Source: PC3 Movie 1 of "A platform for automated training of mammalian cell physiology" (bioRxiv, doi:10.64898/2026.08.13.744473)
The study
The authors built an automated device that perfuses cultured mammalian cells with timed chemical pulses in microfluidic chambers while a moving fluorescence microscope images them, and followed the responses of single cells.

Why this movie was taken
It tests the pre-scheduled (open-loop) mode on a second cell line. PC-3 cells (human prostate cancer) stably express the cytoplasmic calcium sensor GCaMP6f (shown in grey, brighter when calcium rises). One chamber, one field, 10X objective, blue excitation. Schedule: about 10 min of normal medium, then three trains of five 2-min pulses of medium with 5% DMSO, each pulse followed by 8 min of normal medium, with an extra 30 min of normal medium between trains. Images were taken every 7 s; 1952 frames at that interval would be about 228 min. No clock, pulse marker or scale bar is printed. The movie was downsampled to 10% of original size; from the stated calibration, one pixel is probably about 5.5 µm.

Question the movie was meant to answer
Does calcium fluorescence in PC-3 cells change over the course of repeated DMSO exposure, and if so when, in which cells and with what time course?

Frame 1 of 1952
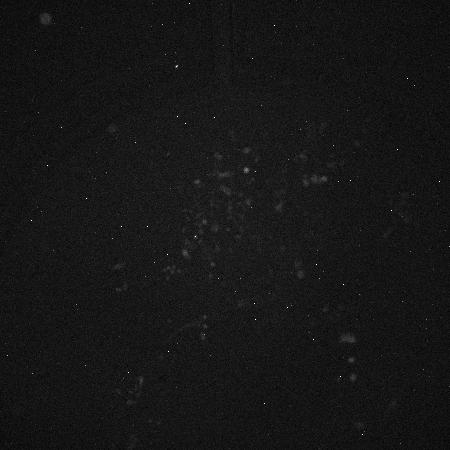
PC-3 cells hold cytoplasmic calcium near 100 nM by pumping it out across the plasma membrane and into the endoplasmic reticulum, against a steep gradient from both sides. Opening channels in either membrane lets calcium flood in within seconds, and the pumps then bring it down again. GCaMP6f reports this balance: calcium-loaded calmodulin folds onto its partner peptide and the fluorophore brightens. In other cell types, DMSO at a few percent can release stored calcium, and 5% (about 0.7 M) also raises osmolarity sharply, so cells shrink, then reswell as DMSO enters and again when it is washed out. Each pulse could therefore act at its onset, its removal or both, and repeated trains test whether cells adapt, sensitise or become damaged.

By the schedule, the cells are now in normal medium before the first pulse. They appear to be at rest: most are barely above background, as expected for GCaMP6f at low calcium, in a loose central cluster with scattered small groups around it. A few cells are brighter, which could mean higher calcium, more sensor, or rounding; one frame cannot separate these. The sharp single-pixel points are probably camera noise, not cells.

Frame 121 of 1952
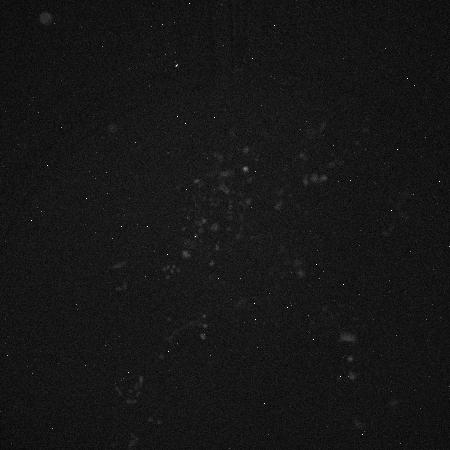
The PC-3 cells shared a brief calcium rise before any scheduled DMSO. It appeared by frame 9 in the upper central cluster and the upper side group. By 13 about forty cells had clearly brightened, many roughly doubling, and by 17 the rise had moved to cells lower in the cluster. Two cells at the cluster's lower edge were among the last, still bright at 21, and nearly all were at rest by 29. Quick release from the endoplasmic reticulum, cleared by the pumps and passed down the cluster by flow or by a messenger such as ATP, would fit. Starting perfusion may have set it off, but nothing here reports the trigger. The large cell near the lower group hardly changed.

The brightest cell stayed bright throughout, which favours more sensor, rounding or sustained high calcium over a passing spike.

If the nominal 7 s clock holds, the first pulse fell around frames 86–103. Total cell light is only about 7% higher at 105–121 than before, so either the cells respond weakly or little DMSO has reached them.

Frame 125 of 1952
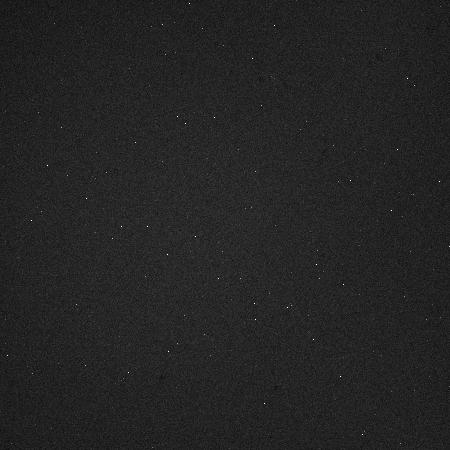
The PC-3 cells almost certainly did not change their calcium this abruptly. Every cell vanishes together within four frames at most, including the steadily bright one and the isolated groups far from the central cluster, while the background rises by more than half. A fall in calcium would dim GCaMP6f, but cells already near rest have little left to lose, and the sensor-rich cell should still show some glow. Each cell would also clear calcium at its own rate, so such a uniform, simultaneous loss is not what pumps would produce.

The camera's fixed bright points are unchanged, so it is still recording; lost focus or a shifted field probably explains the gap, making calcium unreadable here.

Mass detachment under flow is possible, but would probably leave stragglers or cells caught drifting. If the same cells return in the same arrangement, detachment is ruled out. Nothing here can be counted as a DMSO response.

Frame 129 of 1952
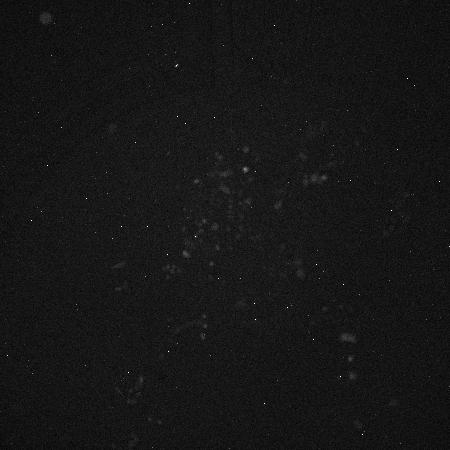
The PC-3 cells stayed attached, and their calcium is again readable and low. The loose central cluster, the scattered small groups and the one brightest cell are all back within two frames, and the background has fallen with their return. Cells washed off by flow could not come back to such an arrangement, since re-adhering through integrins takes many minutes, so detachment is ruled out. A whole population emptying and refilling its calcium, each cell regaining its own brightness, is equally implausible. The gap was an imaging dropout, probably of one distinct image. Lost focus or a shifted field fits better than missing excitation light, which would have lowered the background instead of raising it.

Most cells are still barely above background, with no collective brightening and no further rise over the last two frames. Pumps and leaks therefore still appear balanced near rest. A DMSO response confined to the gap would have been missed, but no sustained one is visible here. The brightest cell's persistence again favours more sensor, rounding or chronically raised calcium.

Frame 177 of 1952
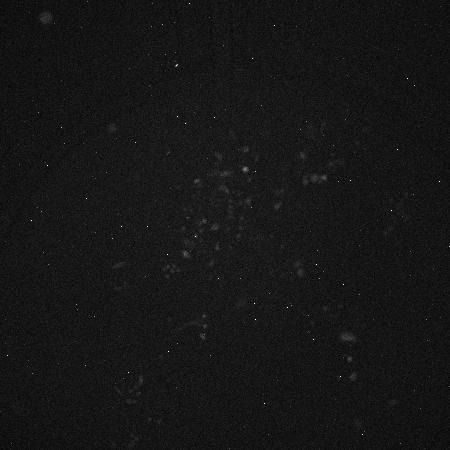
Individual PC-3 cells still seem to release calcium briefly while the population stays at rest. One cell in the lower part of the central cluster brightened by frame 137 and was dim again at 145. A second, smaller flash appeared near the elongated cells higher in the cluster at 153 and was gone by 161, though seen only once it could be noise. The first is probably a short release from the endoplasmic reticulum, quickly cleared by the pumps. Unlike in the early shared rise, neighbours did not follow, so there is no sign of a spreading wave or a shared stimulus.

The other cells, including the persistently bright one, kept their calcium signal and positions, with no clear shrinkage at this resolution. On the nominal clock, the second pulse would have just begun (about frame 172), yet there is no collective rise; delivery lag could explain that. If instead each distinct image represents 7 s, only about 5 min have passed and no DMSO has arrived, so this quiet cannot yet be called unresponsiveness.

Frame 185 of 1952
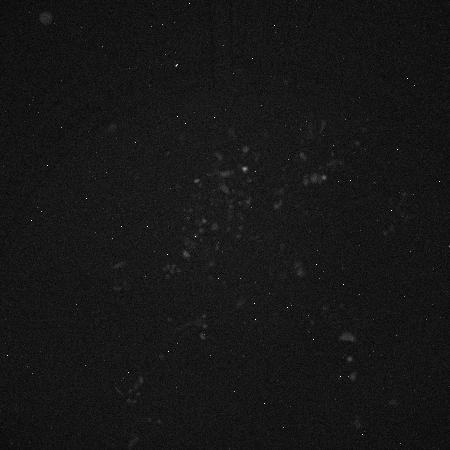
The PC-3 cells may just be starting to brighten together. All their signal vanished once more around frame 180, and the same cells were back in the same arrangement by 184. As at frame 125, neither pumping nor detachment could do this, so it is a second imaging dropout. The two gaps lie about 55 frames apart, which does not match the roughly 86-frame pulse cycle on the nominal clock, so DMSO is an unlikely trigger of the gaps.

The upper cells return about a tenth brighter than before the gap, while those lower down hardly differ. On the nominal clock the second pulse began near frame 172, so DMSO reaching the upper cells first is possible. Several cells also show crisper outlines, so a changed focal plane could contribute, and a single image cannot separate the two. The large cell near the lower group is still spread, with no clear retraction yet. A brief response within the gap would have been missed.

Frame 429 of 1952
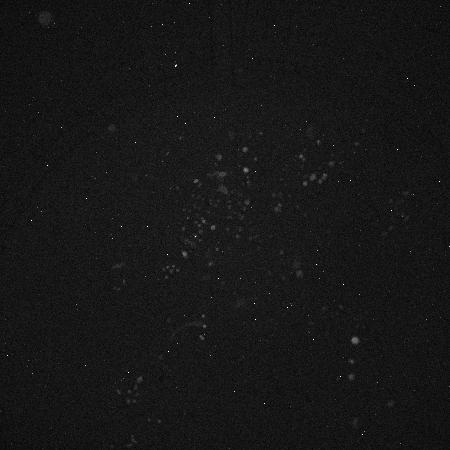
The PC-3 population now brightens with the pulses. Nearly all groups rise together around frames 197, 285 and 371, each time by about a quarter of total cell light and for about 1.5–2 min at half height, then return to baseline. The 88-frame spacing is 10.3 min on the nominal clock, close to the scheduled cycle, and the duration suits a 2-min pulse. At 7 s per distinct image the cycle would be only 2.6 min, so the nominal clock is now well supported. Upper cells tend to lead lower ones, as if DMSO sweeps down the field. A small calcium rise is likely, since DMSO releases stored calcium in astrocytes (PMC10706453), but osmotic or direct effects on the sensor remain possible.

The large cell near the lower group pulled in its spread edge as the first of these rises faded, at 201–209, and was nearly circular by 265. The persistently bright cell doubled for one image at 201. Osmotic or actomyosin retraction suits this timing better than mitotic rounding, and no division is visible. Rounding thickens the sensor along the light path, so this cell's lasting brightness need not mean higher calcium.

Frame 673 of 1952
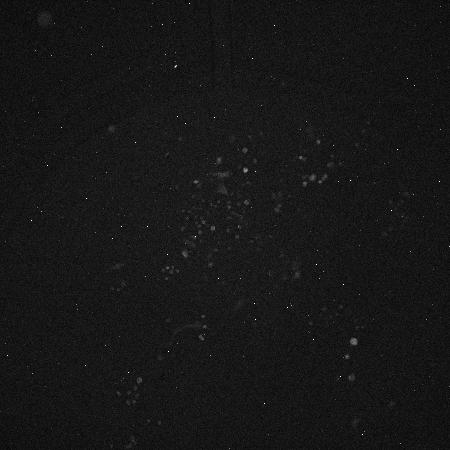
The PC-3 population answers once more and then rests. Around frame 463 the central cluster, the side groups, the persistently bright cell and the large rounded cell brighten together by about a quarter, upper cells some way ahead of lower ones, and are back near baseline by about 485. This follows the three earlier rises at the same interval, so it is probably the response to the last pulse of the first train. A random focus or lamp change would not keep that rhythm. The rises have not shrunk or grown, so the train brings neither clear adaptation nor sensitisation.

From 490 to 673 the cells hold a steady baseline, as expected during the scheduled pause. There is no sustained rise to suggest widespread loss of calcium control, and the pumps appear to have restored the balance.

The large cell remains round without dividing, so mitosis is still unproven, and its signal falls by roughly a quarter during the pause. Its small neighbour has shifted toward it by 673. Several elongated cells again show extended shapes, including the long curved process, so any retraction there was partial or reversible; focus may contribute.

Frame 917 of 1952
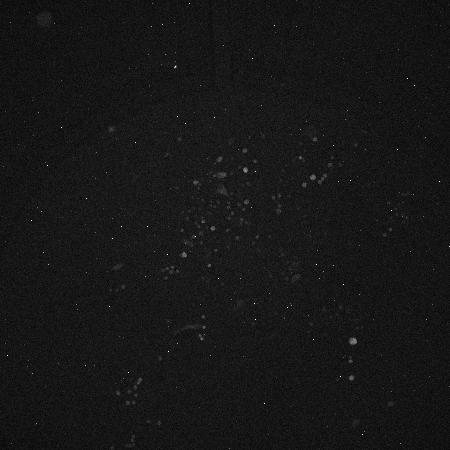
The PC-3 cells respond again as the second train begins. After the long pause they brighten together around frames 817 and 905, by about 28% and 24% of total cell light, for about 2 min each; the second rise is ending at 917. The gap since the previous response, about 41 min, matches one cycle plus the 30-min pause. Each response begins about 3 min after the nominal pulse start, a plausible transit time. Upper cells peak about 1 min before lower ones, so the stimulus probably arrives with the flow.

Cell-free background and a static bright speck stay level, so illumination does not explain the rise. Cells also gain total light without becoming measurably narrower, so compaction alone is not enough. A modest calcium rise fits; a solvent, pH or volume effect on GCaMP6f cannot be excluded without a calcium-insensitive reference.

The pause has not clearly sensitised the cells. The small cell beside the large one moved back from its displacement between 809 and 833, as the first rise passed, suggesting a volume or contractile change tugging on a loose attachment. The large cell stays round and undivided, and its retained sensor argues against a ruptured membrane.

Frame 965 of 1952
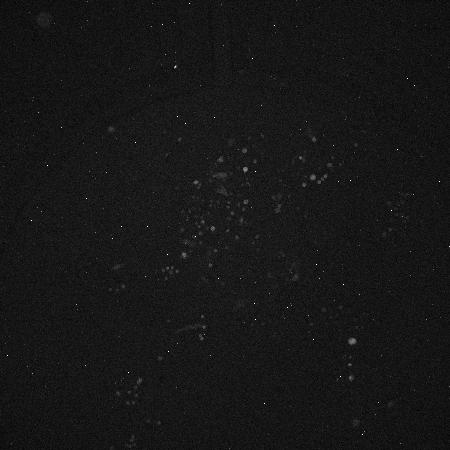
The PC-3 cells sit at their resting calcium level between two shared responses. The rise that peaked near frame 905 has ended by about 925, and cells from 925 to 965 match one another, with none brightening together. The pumps therefore appear to have restored the balance within a few minutes of the last pulse. On the nominal schedule the third pulse of the second train ran from about frame 943 to 960, but the two previous rises began nearly 30 frames, about 3 min, after their nominal pulse starts. The cells are probably still in normal medium, and this quiet cannot be read as unresponsiveness.

The cell below the large round one looks somewhat dimmer and less compact by 965, as do several others. Sensor dilution by reswelling could do this, but slight defocus is as likely. The large cell remains round, undivided and bright, so it still retains its sensor.

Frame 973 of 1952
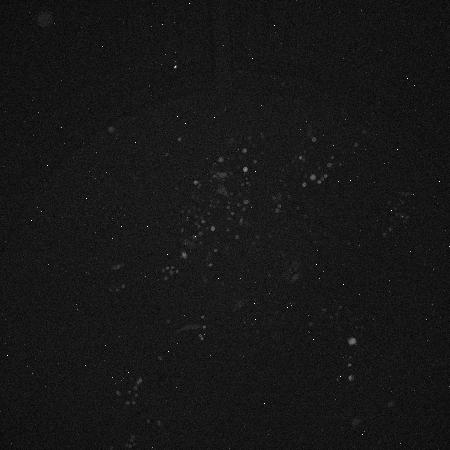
The PC-3 cells remain attached and near resting calcium. All cell signal disappears at frame 968, including that of the bright rounded cells, but the same arrangement is back by 972. As in the two earlier gaps, this is an imaging dropout rather than calcium clearance or detachment. It falls about 1 min before the third response of this train would be due, whereas the first gap fell well after the nominal pulse and the second just as a shared rise was beginning, so DMSO is an unlikely common cause.

The cell below the large round one and several small cells return with sharper outlines, so the softening I noted at 965 was more likely defocus than reswelling. Small differences across the gap, including the dimmer elongated cells, therefore say little about calcium or volume. The large cell stays bright and undivided, suggesting that its membrane still retains the sensor. A transient confined to the gap would have been missed.

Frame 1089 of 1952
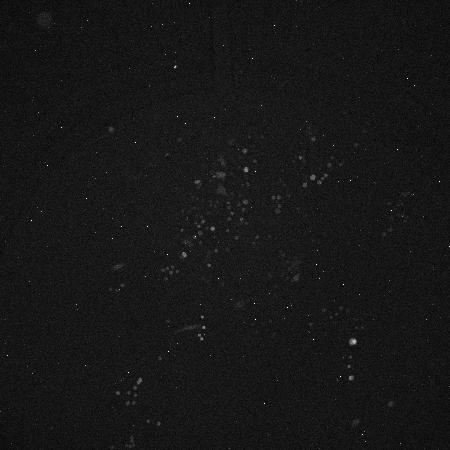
The PC-3 population responds to the third and fourth pulses of the second train. The central cluster, the side groups, the curved elongated cell, the bright rounded cells and the distant lower groups brighten together around frames 993 and 1081, each by 27–28% of total cell light, and are back near baseline between the two. The interval is again 88 frames, about 10.3 min, and upper cells lead the lowest ones by about 0.5–1.5 min, so the repeated arrival of DMSO is by far the likeliest cause. The size of the response does not fall, so the cells show no clear adaptation. A small release or entry of calcium, quickly cleared by the pumps, would fit; because almost every cell gains by a similar fraction, a direct or osmotic effect on the sensor is still possible.

At 1089 the fourth rise is fading. The large round cell has a brighter, off-centre core but remains undivided. Cortical reorganisation or early death could redistribute its sensor, but many cells look crisper here, so focus probably contributes. Its neighbours stay attached.

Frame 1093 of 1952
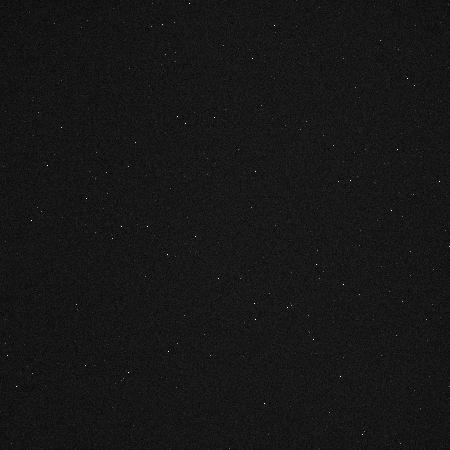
The PC-3 cells' calcium cannot be read here. Just before, at frame 1089, their fourth shared rise of this train was fading. Between frames 1089 and 1092 every cell then loses its signal together, from the dim central cluster to the bright large round cell and the distant lower groups, while the camera's fixed points remain. Pumps could not lower calcium in every cell so uniformly, and the sensor-rich round cell should keep some glow even near rest. Rupture of all the membranes at once, spilling the sensor, would be equally unlikely.

This is almost certainly a fourth imaging dropout like the three before, after which the same cells returned in place; this return is still to be seen. The gaps share no common phase of the pulse cycle, so DMSO remains an unlikely cause. The round cell's off-centre core, seen just before, can be judged only once it reappears.

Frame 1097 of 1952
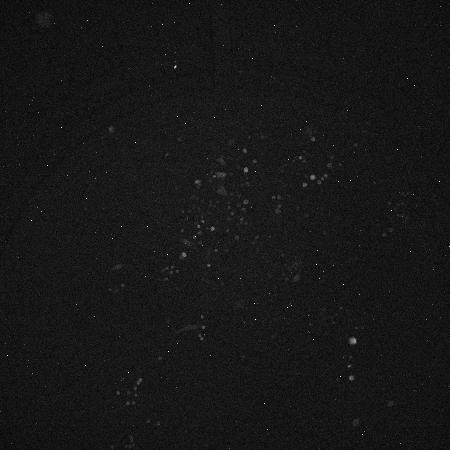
The PC-3 cells are still in place and near resting calcium. By frame 1095 the central cluster, the curved elongated cell, the side groups and the round cells are back in the same arrangement, which confirms a fourth imaging dropout. Cells could not re-adhere, reseal their membranes or all refill with calcium that fast. Their light has also dropped back to baseline across the gap, so the shared rise that was fading at 1089 ended while it could not be seen.

The large round cell kept its bright, off-centre core across the gap and remains undivided. This makes a momentary focus flicker less likely, though a lasting focal offset could still produce it. Sensor displaced by the nucleus or by a reorganised cortex would fit, as would early death; its retained signal argues against membrane rupture.

This is the recovery between two pulses: at the observed rhythm the next shared rise is several minutes away, so quiet is expected.

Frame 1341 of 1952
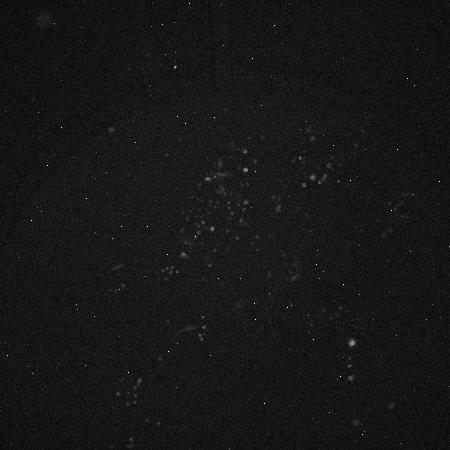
The PC-3 population gives its fifth response of the second train and then rests. The cells brighten together around frame 1169, by about 26% of total light and again 88 frames after the previous rise, and are back near baseline by about 1185. They then stay quiet to 1341, as expected in the scheduled pause. Five equal rises in this train match its five pulses, so the fixed rhythm now ties the brightening firmly to the perfusion schedule.

As this rise passed, one cell in the upper central cluster shifted about 30 µm toward the elongated cell beside it. The move began between 1165 and 1169, was mostly done by 1177–1181 with a thin process trailing behind, and continued only slowly afterward. Its neighbours held position, so the cell itself moved. That is faster than usual integrin-based crawling; a trailing adhesion may have let go as the cell contracted or changed volume with DMSO, allowing recoil or a nudge by flow before it regripped.

The large round cell remains undivided and bright, its core now more central, so the earlier off-centre signal was not a lasting rearrangement.

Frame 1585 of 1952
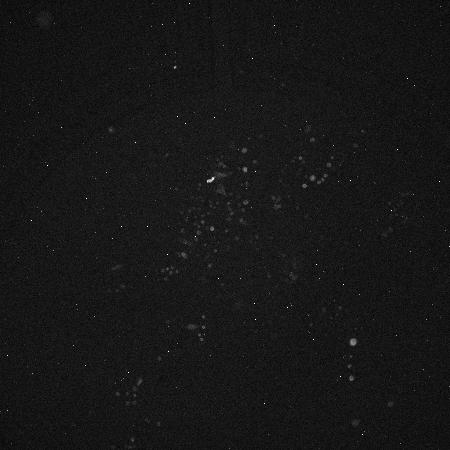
The PC-3 cells begin the third train with the same shared response: they brighten by about 25% around frame 1523, about 41 min after the previous rise, and recover by about 1540.

As that rise faded, one cell in the upper central cluster probably lost tight control of its calcium. The cell that had shifted beside its elongated neighbour had stretched into a short bar; between 1529 and 1533 its signal more than doubled in one step, and it stayed high to 1585, now bent. Washout of DMSO makes cells swell, so continued calcium entry through a strained membrane or failing pumps would fit, though contraction or dying-cell debris could also concentrate the signal. No wave reaches its neighbours.

The large round cell loosened and spread during the pause, visibly by 1389–1449 and most by about 1513, then pulled in again between 1521 and 1533 during the shared rise. It also first rounded up just as an early rise faded. Its respreading makes irreversible death less likely, and the timing supports osmotic or actomyosin retraction set off by DMSO and relaxing in normal medium over mitosis.

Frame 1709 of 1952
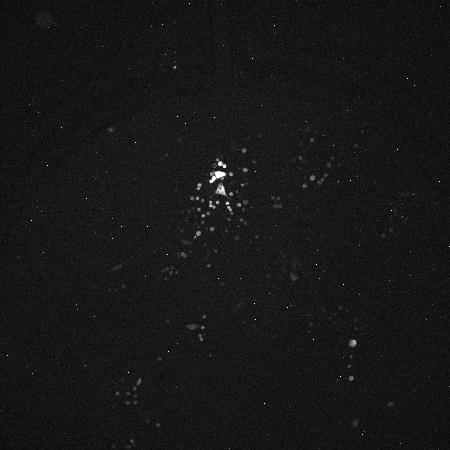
A local group of PC-3 cells has raised its calcium together, far more strongly than in the shared responses. Those continue, with all groups brightening by about a quarter near frames 1613 and 1698. After the first, at 1629, about twenty small cells below and beside the central cluster flashed several-fold for one distinct image and were almost all dim by 1633. The cell with the long-lasting signal stepped up again around 1601 and 1621 and stayed bright.

By 1709, as the second shared rise fades, the elongated and triangular cells beside that cell and dozens of nearby cells glow strongly. The signal is strongest near that pair and fades outward; distant groups and the large round cell hardly join in, so focus, illumination or DMSO acting everywhere at once cannot explain it.

Probably the failing cell or its elongated neighbour released ATP, which opened stores through P2Y receptors and IP3. Both local events come as a shared rise ends, when DMSO washes out and cells should swell; hypotonic stress makes breast cell lines release ATP (PMC11774906). Gap junctions could contribute, but no travelling front is resolved.

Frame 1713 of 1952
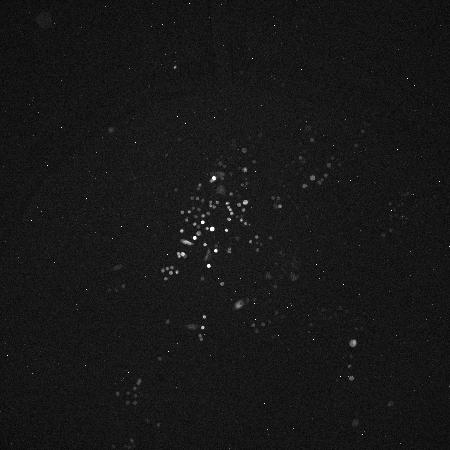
The calcium rise is now travelling through the PC-3 cells as an intercellular wave, which corrects my remark that no travelling front could be resolved. Between 1709 and 1711, the elongated and triangular cells and the small cells above them fall close to rest. Cells lower in the central cluster, the lower-left group and an isolated cell farther below brighten instead. The first cells therefore clear their calcium while the next ones release it, probably through endoplasmic reticulum pumps and plasma-membrane export; inactivation of IP3 receptors could help end release.

The wave crosses gaps without visible cell contact, which favours diffusing ATP over gap junctions, though dim processes could be missed. Its downward bias suggests flow carries the messenger, since the upper side group, about as far from the source, hardly changes; lower sensitivity there is possible.

The suspected source cell alone remains very bright, fitting poor calcium control. Such sequential spread is not what a chamber-wide DMSO step would be expected to produce directly.

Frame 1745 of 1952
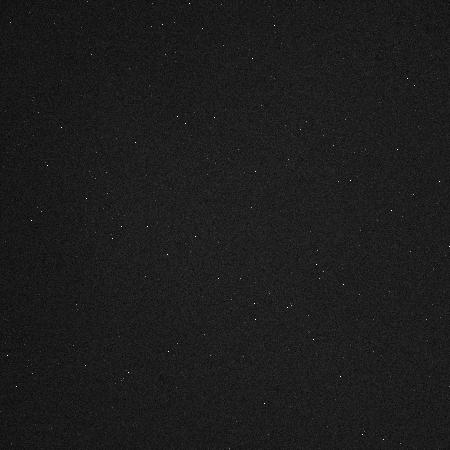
The calcium wave completes its run and dies out, with the PC-3 cells returning to rest. By frame 1718 most of the central cluster has cleared its calcium, while a small group below it, and one cell beside that group, now flash strongly. Cells farther to the side brighten only slightly, and the lowest groups hardly change. These late responders are dim by 1724, so the wave covers about 0.7 mm in roughly 1 min. A diffusing messenger such as ATP would probably fade this way, through dilution, flow and breakdown by surface enzymes; mechanically triggered waves are also known in PC3 monolayers, and in A549 cells they depend on ATP rather than gap junctions (PMC2857883).

The suspected source cell loses its signal smoothly between 1713 and 1733, halving about every 30–40 s, and ends well below the level it held before it first brightened. Pumps alone should have returned it to that level, so leakage of sensor through a damaged membrane is more likely, and would also supply ATP; respreading or detachment remains possible.

The wave followed the end of the shared rise near 1698, and the cells are quiet until the blank at 1745, probably a fifth imaging dropout; their return is still to be seen.

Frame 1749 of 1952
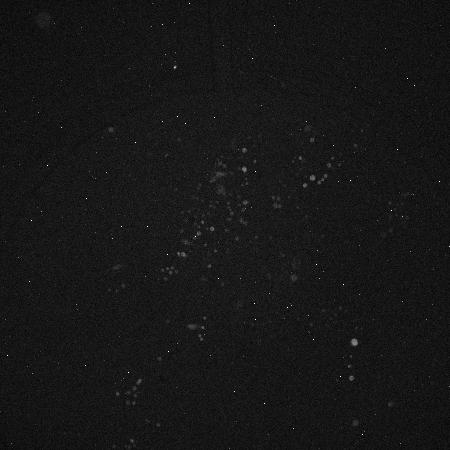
The PC-3 cells came through the calcium wave attached and are back near rest. By frame 1748 the central cluster, the side groups and the bright large round cell have returned in their earlier arrangement, which confirms a fifth imaging dropout rather than detachment or simultaneous calcium loss. The groups that flashed during the wave are dim again, so their pumps appear to have cleared the calcium, and no second wave is visible. Their stores may be refilling, but GCaMP6f in the cytoplasm cannot show this.

Where the wave probably began, only faint, elongated and blurred signals remain. They could be the suspected source cell with little sensor left, or only its neighbours after it ruptured or detached. The signal is lower than before that cell first brightened, which favours loss of sensor over simple recovery, but its fate stays open.

At the observed rhythm the next shared response is still about 3 min away, so the quiet here is expected.

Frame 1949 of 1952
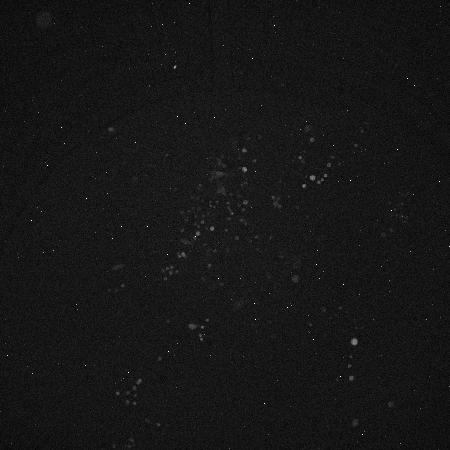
The PC-3 cells finish the movie attached, still answering the last two pulses. They brighten together around frames 1787 and 1877, by about 25% and 23% of total cell light, and recover each time, which completes five responses in the third train. Even the strong local wave did not abolish this shared response. A sixth one-image dropout near 1765 hides nothing lasting.

As each rise ends, a few cells flash further. One low in the central cluster stays high to 1797–1801 and again to 1885–1889, when a cell in the upper cluster also doubles; all fade within about a minute. Another low cell brightens at 1917, away from any shared rise. Flashes near the end of a pulse would fit swelling on washout and release from stores.

Faint elongated and triangular cells persist where the wave began, but the source cell's signal does not recover. The large round cell remains bright and undivided, arguing against rupture.

Overall the cells show a small, rhythmic, non-adapting rise with the pulses, and far larger calcium events in few cells or local groups, some as a rise ends. The rhythm ties the shared rise to perfusion; without DMSO-free pulses it cannot show which property of the pulse matters.

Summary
PC-3 cells hold cytoplasmic calcium low by pumping it out and into the endoplasmic reticulum; GCaMP6f brightens when release or entry outruns the pumps. Times are frames, about 8.6 per minute; the pulse rhythm supports this clock.

About forty cells shared an early rise around frame 13, before any scheduled DMSO. From then on nearly all cells brightened together with the pulses: clearly at 197, 285, 371 and 463 (and perhaps weakly near 111), then at 817, 905, 993, 1081 and 1169, then at 1523, 1613, 1698, 1787 and 1877. The large cell near the lower group rounded as one rise faded (201–265), respread during a pause and retracted again at 1521–1533, without dividing.

Larger local events came late. About twenty cells below the cluster flashed at 1629. One cell in the upper cluster brightened stepwise from 1533; at 1709 dozens of neighbours fired, and a wave ran down the cluster and was gone by 1721–1724. The source cell then lost its signal. Six blanks were imaging dropouts.

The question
Yes. Fluorescence rises with almost every pulse, in at least three quarters of tracked cells and in all groups. Total cell light gains about 23–28%, for about 2 min at half height, then recovers. Rises recur every 88 frames (10.3 min), with about 41 min between trains, as scheduled. Upper cells peak up to about 1 min before lower ones, and background and a static speck do not follow, so flow-borne DMSO fits and focus or lamp changes do not. There is no clear adaptation. Whether the whole rise is calcium is unproven: osmotic, pH or solvent effects on the sensor could contribute. The absolute transit delay, the weak first response and the lack of DMSO-free pulses limit the answer.

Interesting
First, the shared rise is small, uniform and repeatable, unlike the several-fold flashes. Its rhythm is near certain; its calcium origin is a moderate guess. A calcium-insensitive sensor, emptied stores and an osmolarity-matched pulse would separate the causes.

Second, the local burst at 1629, the wave at 1709, the source cell's first step and several late flashes came as shared rises ended. Swelling on washout may release ATP, which spreads with flow; this is a moderate guess from few events. Apyrase or P2Y blockers should stop the waves, and slower washout should make them rarer. The source cell ended dimmer than before it brightened, suggesting a leaking membrane; a membrane-impermeant dye would test this.

Third, the large cell retracted around two rises and relaxed in a pause, and another cell jumped about 30 µm during the rise at 1169. This favours osmotic or actomyosin retraction over mitosis. DNA labelling, focus stacks and myosin inhibition would test it.

